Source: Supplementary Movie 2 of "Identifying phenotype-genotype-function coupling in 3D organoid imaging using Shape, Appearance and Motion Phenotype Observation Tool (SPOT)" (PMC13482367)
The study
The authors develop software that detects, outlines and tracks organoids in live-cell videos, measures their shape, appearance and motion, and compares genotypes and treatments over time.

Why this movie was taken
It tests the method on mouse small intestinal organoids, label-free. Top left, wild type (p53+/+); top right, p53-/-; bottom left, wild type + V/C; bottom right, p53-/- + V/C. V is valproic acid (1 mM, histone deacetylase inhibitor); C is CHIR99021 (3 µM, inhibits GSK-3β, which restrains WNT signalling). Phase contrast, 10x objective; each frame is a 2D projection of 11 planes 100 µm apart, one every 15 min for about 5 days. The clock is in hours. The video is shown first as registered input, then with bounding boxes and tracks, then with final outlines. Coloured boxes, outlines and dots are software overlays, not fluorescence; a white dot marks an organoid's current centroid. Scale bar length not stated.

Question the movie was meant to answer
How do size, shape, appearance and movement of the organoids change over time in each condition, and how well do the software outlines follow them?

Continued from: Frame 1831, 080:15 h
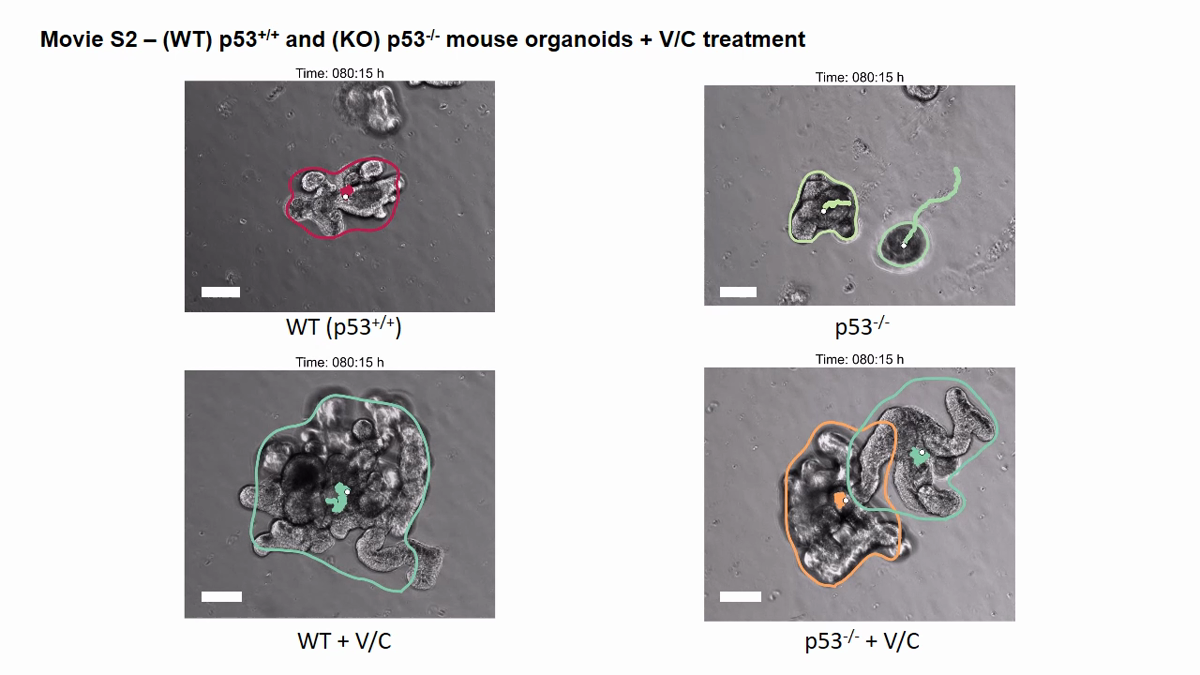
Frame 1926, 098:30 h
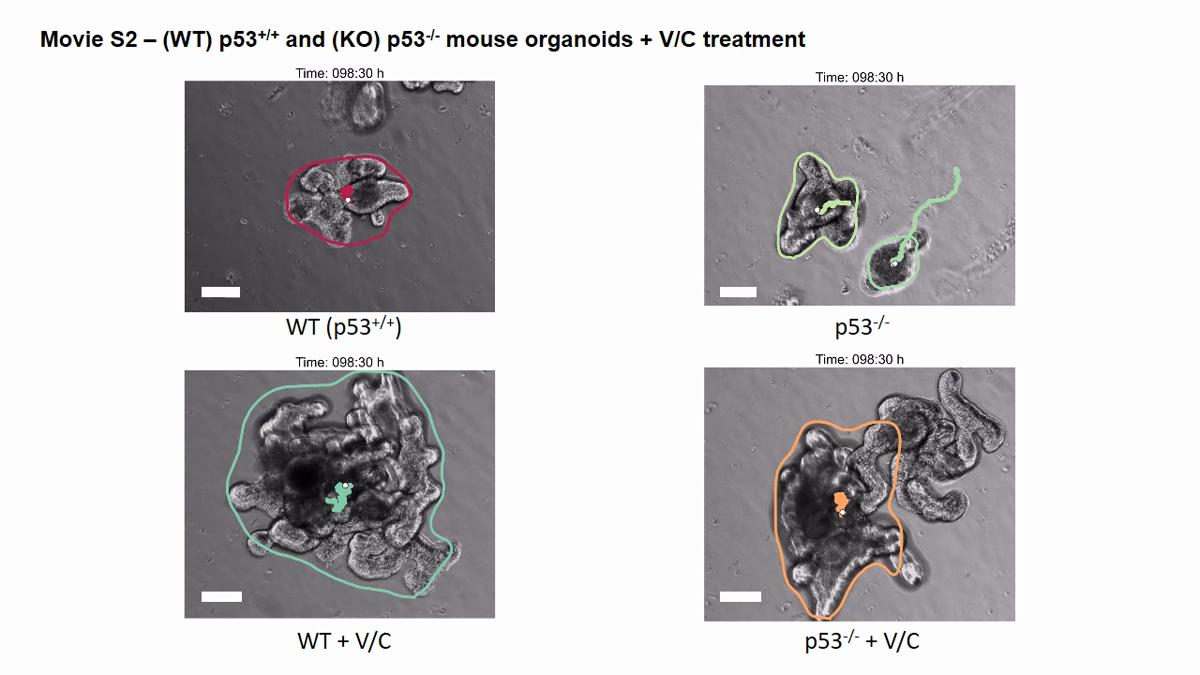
V/C-treated epithelium keeps elongating in crowded space, and some of its tubes now buckle. In the p53-/- pair, the arm pressed against its neighbour changes from a smooth arc at 80 h to a kinked tube by 98 h, as expected if division adds length while its blind end is held, though uneven actomyosin contraction could also bend it. Arms behind it coil and the forked end lengthens. Next door, the ragged core darkens steadily from before 90 h while its lower arm extends, so filling or decline inside overlaps with growth outside. The angular organoid's track comes and goes although its walls stay crisp, so this gap is not death, and its neighbour's outline still claims the touching arm. In the wild-type V/C organoid, short lobes beside the dark core lose their crisp edges by about 97-98 h, probably the first sign that the epithelium there is failing.

Untreated p53-/- buds lengthen around a nearly fixed centroid. The former sphere grows a small knob at its pointed tip by about 87 h, which has a clear neck by 90-92 h. Its outline largely misses that bud, so size and shape measurements would understate this new growth.

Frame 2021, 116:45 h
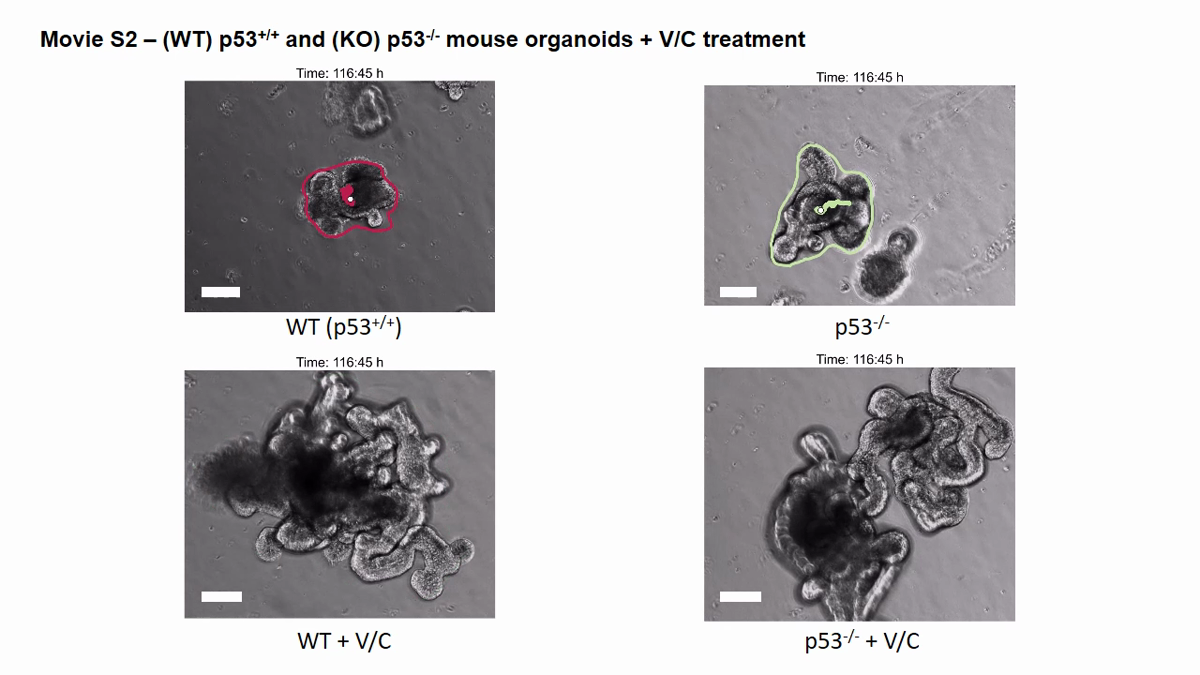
The wild-type V/C organoid's failure is gradual at first. Its dark core pushes grainy material past the fuzzy side from about 99-101 h, creeps outward for some 14 h, then spreads fastest after about 114 h. Cell debris probably weakened or breached the epithelium there. The software's outline is missing for most of the early leak, from about 101 h until about 110 h, then at 111-115 h encloses this material along with living-looking arms, so its area would not separate tissue from debris.

The ragged p53-/- V/C organoid rounds up around its dark core while its top bud lengthens into a stalked finger and its lower arm swings inward. Contraction of the body and growth at the tips could both contribute.

Untreated wild type shrinks by about a tenth from its peak near 98 h as its pointed bud retracts and its edge roughens, probably through cell loss. Untreated p53-/- buds enlarge and round up, and its outline grows by roughly a third. The former sphere's body grows rounder rather than smaller, its dark core broadening as its pale tip shortens, while its necked bud widens; continued filling with shed cells could explain this. Its outline drops out at 108 h, returns until about 110 h, then is lost although the tissue remains.

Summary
Intestinal organoids are closed epithelia. Known stem-cell niches feed crypt-like buds, and old cells are shed into the lumen. Untreated wild type swelled, formed a first bud by about 34 h, suddenly lost about a quarter of its area near 38 h, recovered and budded further, then darkened and shrank after about 98 h, though it ended larger than it began. A second wild-type body probably ruptured from about 70 h. The main untreated p53-/- organoid stayed plump longer, budded from about 64 h, and kept enlarging its buds to the end. Its spherical neighbour swelled while moving, formed one bud by about 87 h, then rounded up as the bud widened. Another p53-/- fragment swelled into a cyst, collapsed at about 44-46 h, elongated and left the field.

V/C-treated epithelia of both genotypes expanded most, becoming heavily folded or budded by 51 h and branched into tubes by about 70–80 h. CHIR99021 probably sustained this by stabilising β-catenin, with valproate supporting self-renewal, but neither signalling nor division was measured. Their cores darkened late, probably through shed cells, overlapping tissue and poor supply. The wild-type V/C core began leaking at about 97–101 h and spilled fastest after 114 h, while the p53-/- cores stayed enclosed and outer arms remained crisp.

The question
Partly. The 000:00, 051:00 and 079:00 h frames show V/C organoids becoming largest and most branched, and untreated ones forming shorter buds. Appearance changes from clear epithelium to dark cores, most strongly by 116:45 h. Centroids of the main organoids move little, so motion is mostly growth in place; several small p53-/- bodies move farther, past a trail that hardly shifts, so bulk gel flow is unlikely. Outlines follow compact bodies well at 051:00 h, but include gel between arms, miss projections, share touching tissue and merge debris with epithelium. They drop out and return, and the wild-type V/C outline is absent for most of its early leak. At 116:45 h only the two main untreated organoids remain outlined. With one or two main organoids per condition and unequal starting sizes, genotype effects cannot be established.

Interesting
First, dark material escapes the wild-type V/C core while its far arms stay intact, and an untreated wild-type body sheds a similar cloud at about 70 h, so V/C is not required. Luminal overfilling may breach old epithelium without harming distant niches. I am fairly confident of rupture, less of its cause. Propidium iodide, a membrane label and luminal dye could show death and leakage; replicates should test whether p53 matters.

Second, wild type collapses within 45 minutes and swells again within three hours, around the time it buds. A brief leak that reseals fits this speed better than slow fluid uptake, but actomyosin contraction is possible. Lumen shrinkage is known to be needed for budding (PMC11999871). Imaging lumen volume in 3D with luminal dye, Lgr5 and Paneth-cell markers, while blocking fluid transport or myosin, would separate these.

Third, V/C-treated p53-/- tubes fork, coil and kink where they touch a neighbour. Tip growth under confinement may cause buckling, and forking may reflect niche splitting; both are guesses. EdU, an Lgr5 reporter and gels of different stiffness would test them, and differently labelled organoids would show whether contact becomes fusion.

